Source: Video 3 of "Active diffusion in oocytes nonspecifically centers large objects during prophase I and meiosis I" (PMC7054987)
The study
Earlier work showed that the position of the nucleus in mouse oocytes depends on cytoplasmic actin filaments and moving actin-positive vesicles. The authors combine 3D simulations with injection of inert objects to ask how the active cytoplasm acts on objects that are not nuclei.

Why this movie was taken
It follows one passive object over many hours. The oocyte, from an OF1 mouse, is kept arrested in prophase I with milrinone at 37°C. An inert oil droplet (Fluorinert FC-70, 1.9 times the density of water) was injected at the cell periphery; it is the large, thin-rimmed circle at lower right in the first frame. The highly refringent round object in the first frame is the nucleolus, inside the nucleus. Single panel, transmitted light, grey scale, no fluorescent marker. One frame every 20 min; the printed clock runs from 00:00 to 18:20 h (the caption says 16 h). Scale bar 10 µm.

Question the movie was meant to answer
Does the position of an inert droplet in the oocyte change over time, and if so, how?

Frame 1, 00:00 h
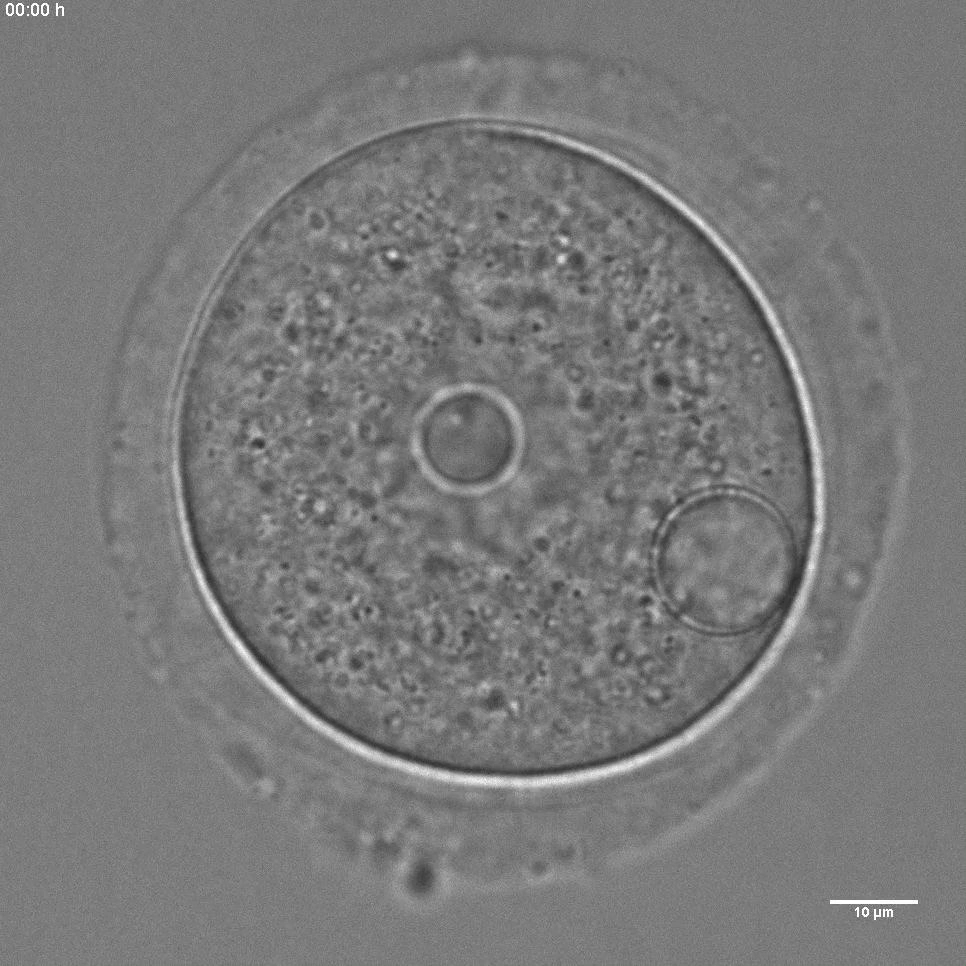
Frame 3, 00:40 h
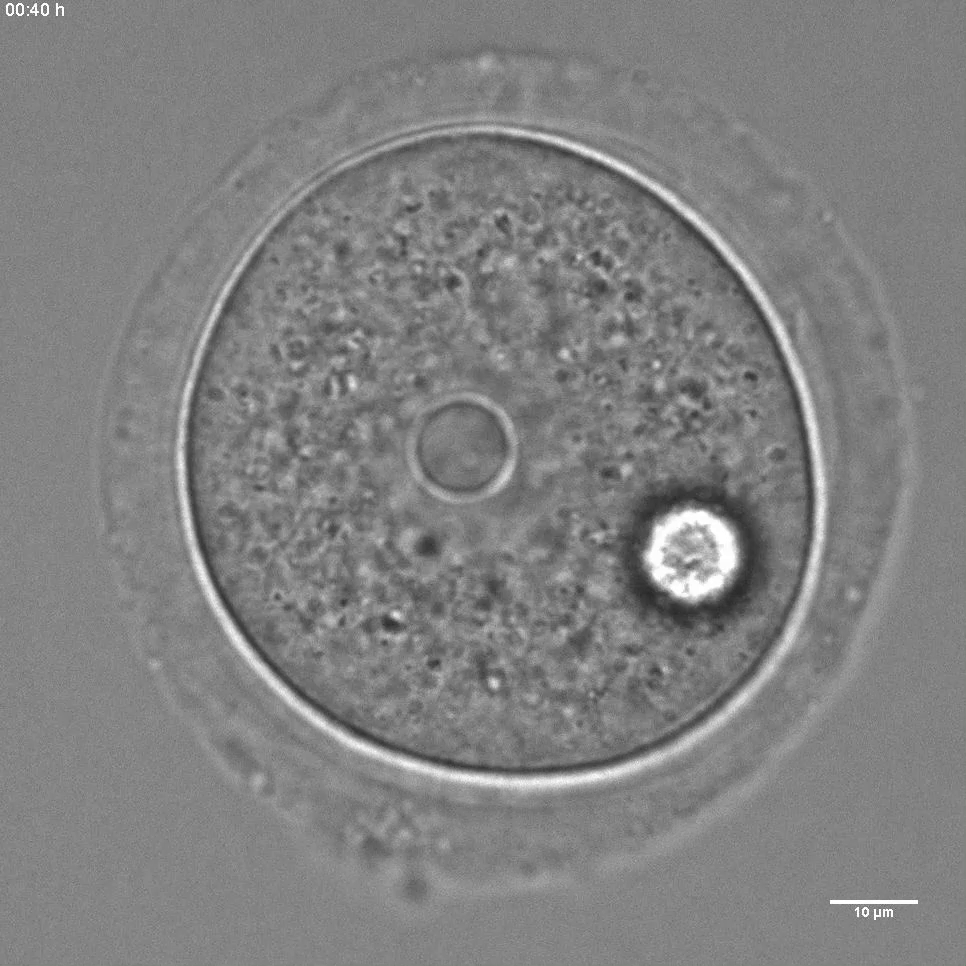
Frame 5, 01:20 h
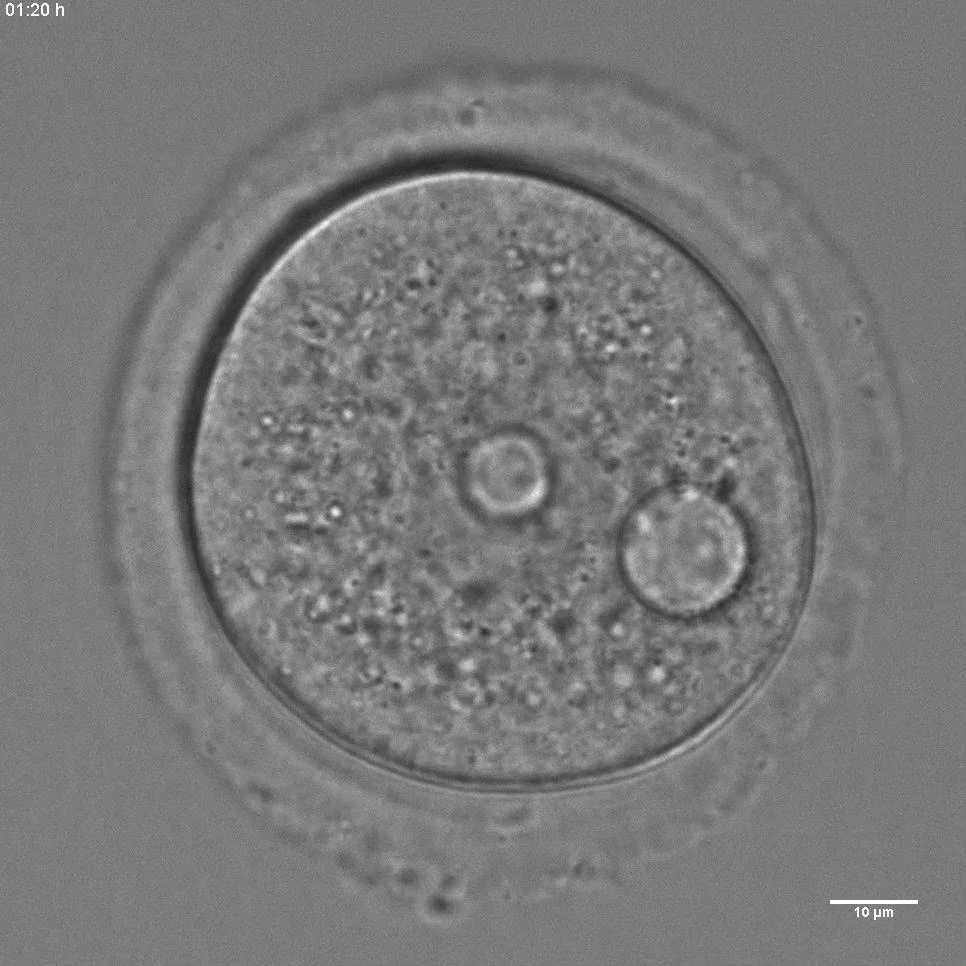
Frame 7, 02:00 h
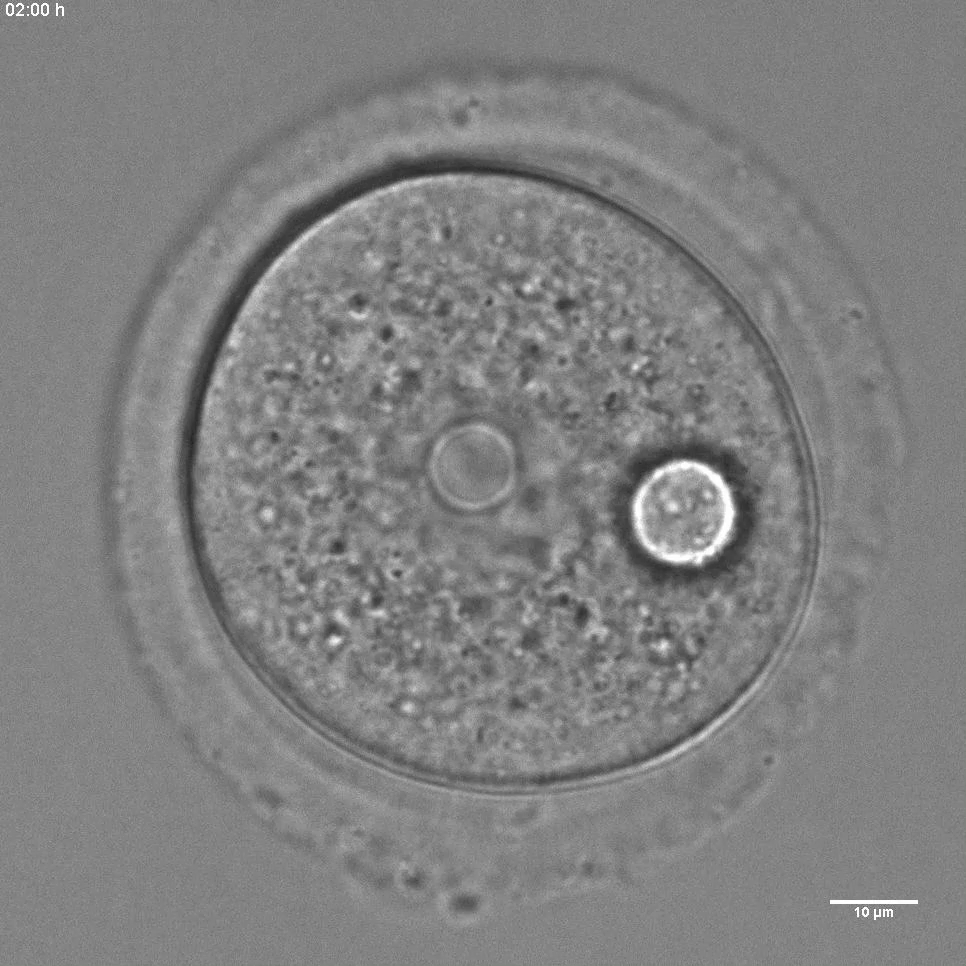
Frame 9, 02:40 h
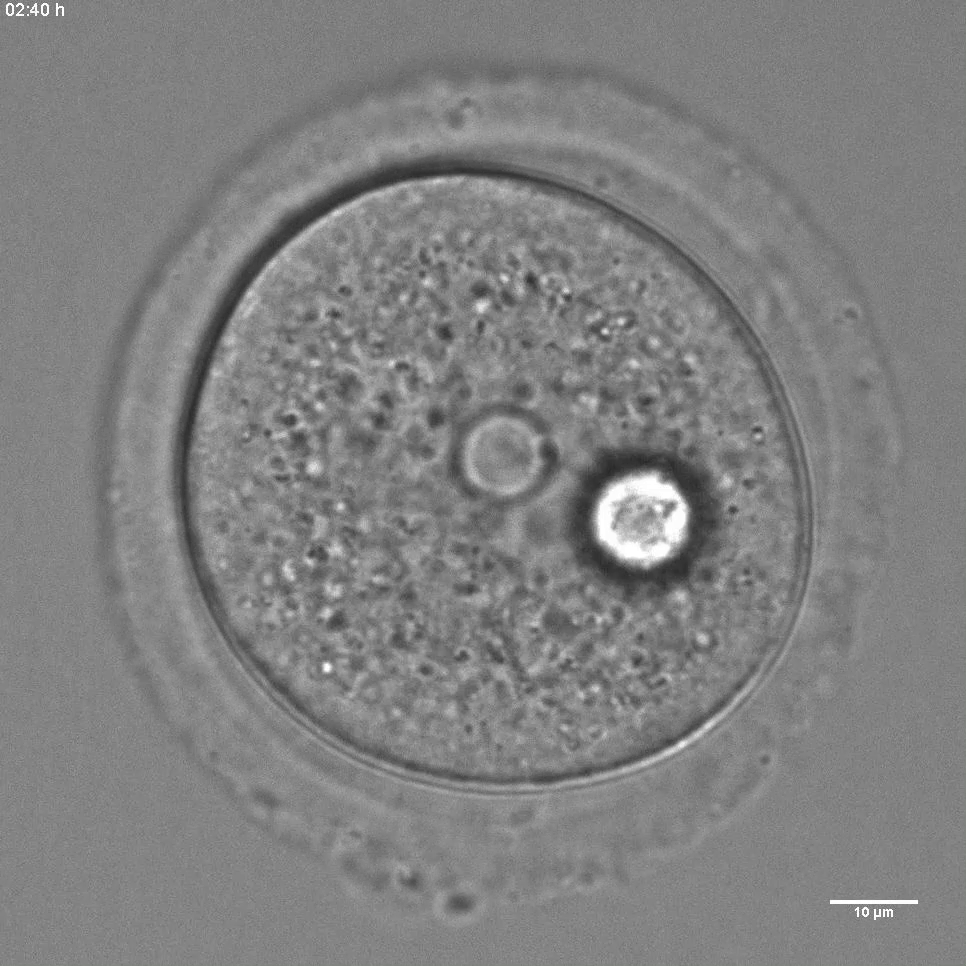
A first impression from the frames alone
Opposite contrast of droplet and nucleolus may give the direction of the unseen depth movement: the droplet goes toward the objective, probably downward. Seen: the droplet is transparent in frame 1 and bright-cored with a dark halo in frames 2-4, while the nucleolus stays dark-centred. At frame 5 the plane changes: the nucleolus becomes light-centred and the droplet comes into focus. From frame 7 the droplet turns bright-cored again, while the nucleolus stays light-centred, so the focus did not simply drift back. Known: perfluorocarbon oils have a lower refractive index than cytoplasm and act as diverging lenses, while dense nucleoli act as converging ones, so the two brighten for opposite defocus. Inference: a bright-cored droplet lies on the objective side of the focal plane, and the frame 5 change moved the plane that way. On an inverted microscope this means the droplet sank twice, and it may end under the nucleus rather than centred in 3D. This would turn the notes' open depth question into a testable answer.

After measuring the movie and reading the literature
"Centred" oil drop also moves in depth
In one movie of one mouse egg cell, the changing brightness of an injected oil drop and of the nucleolus indicates that, while the drop moved toward the middle as seen from above, it also moved roughly ten micrometres in depth toward the microscope lens, for a reason that is not known.

Three cautions come first. This is one cell in one movie; depth is inferred from contrast, with no z-stack or known-depth standard; and the two other long movies show no net descent (0 of 2), though both are meiosis I cells.

The movie asks whether an inert droplet is centred in a prophase oocyte. Seen from above it is, going from 27 µm to 2-5 µm from the centre. The first reader noticed contrast changes that might reveal the unseen axis. They are real. The nucleolus has its bright ring outside the dark one in 4 of 4 early frames and inside in 11 of 11 later measured frames, although its core is clearly light in only 5 of those 11. The droplet goes from faint rim to saturated core, returns near focus at frame 5, and brightens again. The oocyte edge loses its outer bright rim at the same refocus.

A wave-optics model gives the same polarities for a low-index droplet and a high-index nucleolus. Fitted profiles place the droplet level with the nucleolus at frame 1 and about 11.5 µm nearer the objective at frame 14, 9-16 µm across parameters. The early 6 µm is less certain; extreme settings allow 0 to 10. The fitted value hardly changes across the refocus, so 'sank twice' should read as one gradual movement. The named stand is an inverted model (general knowledge), so this is downward.

The cause is untested. The droplet is dense, but with cytochalasin D a droplet keeps its depth relative to focus. In the untreated meiosis movie the offset is constant for 12 h, falls at polar-body extrusion and then largely returns. Rotation of the oocyte could produce the early part; passage to one side of the nucleus could produce the later part. The end state is also unsettled: the nucleolus cannot be measured late, and the oocyte edge, used as an absolute gauge, gives conflicting depths before and after frame 20. That the droplet rests beneath the nucleus is the likelier arrangement, not a measurement.

The paper plots X and Y and calls a droplet centred from those. Fig. 3A shows droplet and nucleus in two planes and Fig. S2A shows them overlapping; no depth track was seen in the figures and passages I opened. Figs. 4 and S3, which include droplet data, were not opened. Gravitational creep through actin is known in frog oocyte nuclei. What is left as new is a model-based depth track for one droplet, useful mainly as a caution about 2D centring. Z-stacks with a density-matched oil would test it.

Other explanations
1. Focus change only (~4%). Against: a common refocus cannot change the droplet-nucleolus difference; in f1-4 nucleolus and edge hold nearly steady while the droplet changes.
2. Nucleolus rises, or nucleus is pushed, for part of f5-14 (~25% contributes). The plane is not independently fixed there. Against in f1-4: nucleolus offset steady at 1.5-2 µm.
3. Rotation of the oocyte inside the zona in f1-4 (~20%). 6 µm at 27 µm radius is ~13 degrees. Not measured, not excluded.
4. Sinking by weight alone (~10%). For: 1.9x density, direction. Against: V8 with cytochalasin D keeps the droplet 0 to -1 µm from the plane. Caveat: unknown starting depth, meiosis I, drug, and edge contrast there drifts (inner rim 29 to 57 to 18).
5. Nucleus blocks the centre and the side is chance (~40% for f5-14). One cell cannot exclude it. In f1-4 contact looks unlikely (xy distance ~28 µm, from the a check position and a hand-set nucleolus position) but an eccentric nucleolus could bring contact close.
6. Depth sign wrong (~5%): needs an upright light path, or a droplet index above cytoplasm.

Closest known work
Nearest opened: PMC4649616 (passages): dense bodies creep under gravity through nuclear actin in Xenopus oocytes and sediment when actin is disrupted. Same kind: slow depth drift of a body held in actin. Different: nucleus not cytoplasm, frog, endogenous bodies, measured z; here gravity is not shown as the cause.
PMC7054987 (source, opened): same droplet and its xy centring; two-plane image in Fig. 3A. Left as new: a model-based depth track of one droplet relative to the nucleolus over 4 h 20 min.
PMC7173961 (search listing only, not opened): actin centring in extract droplets.
Feric and Brangwynne 2013: cited in the source, not opened.
Searches on mouse oocyte droplets and contrast-based depth returned no such track; the search covers titles and abstracts only.

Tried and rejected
Results against my reading:
- V8 (cytochalasin D): no sinking, offset 0 to -1 µm over the movie.
- V7: offset constant at 4-5 µm for 12 h, no descent. At polar-body extrusion it falls to ~0 or below (f40-43; poor fits, r 0.59-0.72), then returns to 3-3.5 µm by f48-51 (r 0.95-0.96). Edge contrast also changes at f39, so part may be focus or cell shape. My first report gave the upward shift without the return.
- Edge used as absolute depth gives an inconsistent picture: plane ~9 µm below the equator in f5-14 but ~2-5 µm below later, which would put the droplet ~17 µm down at f14 and ~10-14 µm later, i.e. rising afterwards. It also gives a larger f4/f5 plane shift than the ~5 µm from the nucleolus. Edge values in f1-4 exceed the model's range. So 'stalls' and the 3D distance of 11-14 µm are withdrawn as results.
- 2 of 11 post-refocus nucleolus cores are dark, 4 neutral.
Rejected: 'sank twice'; the fitted relative depth is nearly unchanged across the refocus (-6.0, -5.5).
Failed steps: droplet detection in frames 2-4 of a check locked onto the oocyte rim (replaced; its nucleolus distances for f2-4 are not used); V7 tracking after f38 in a check was lost (reseeded).

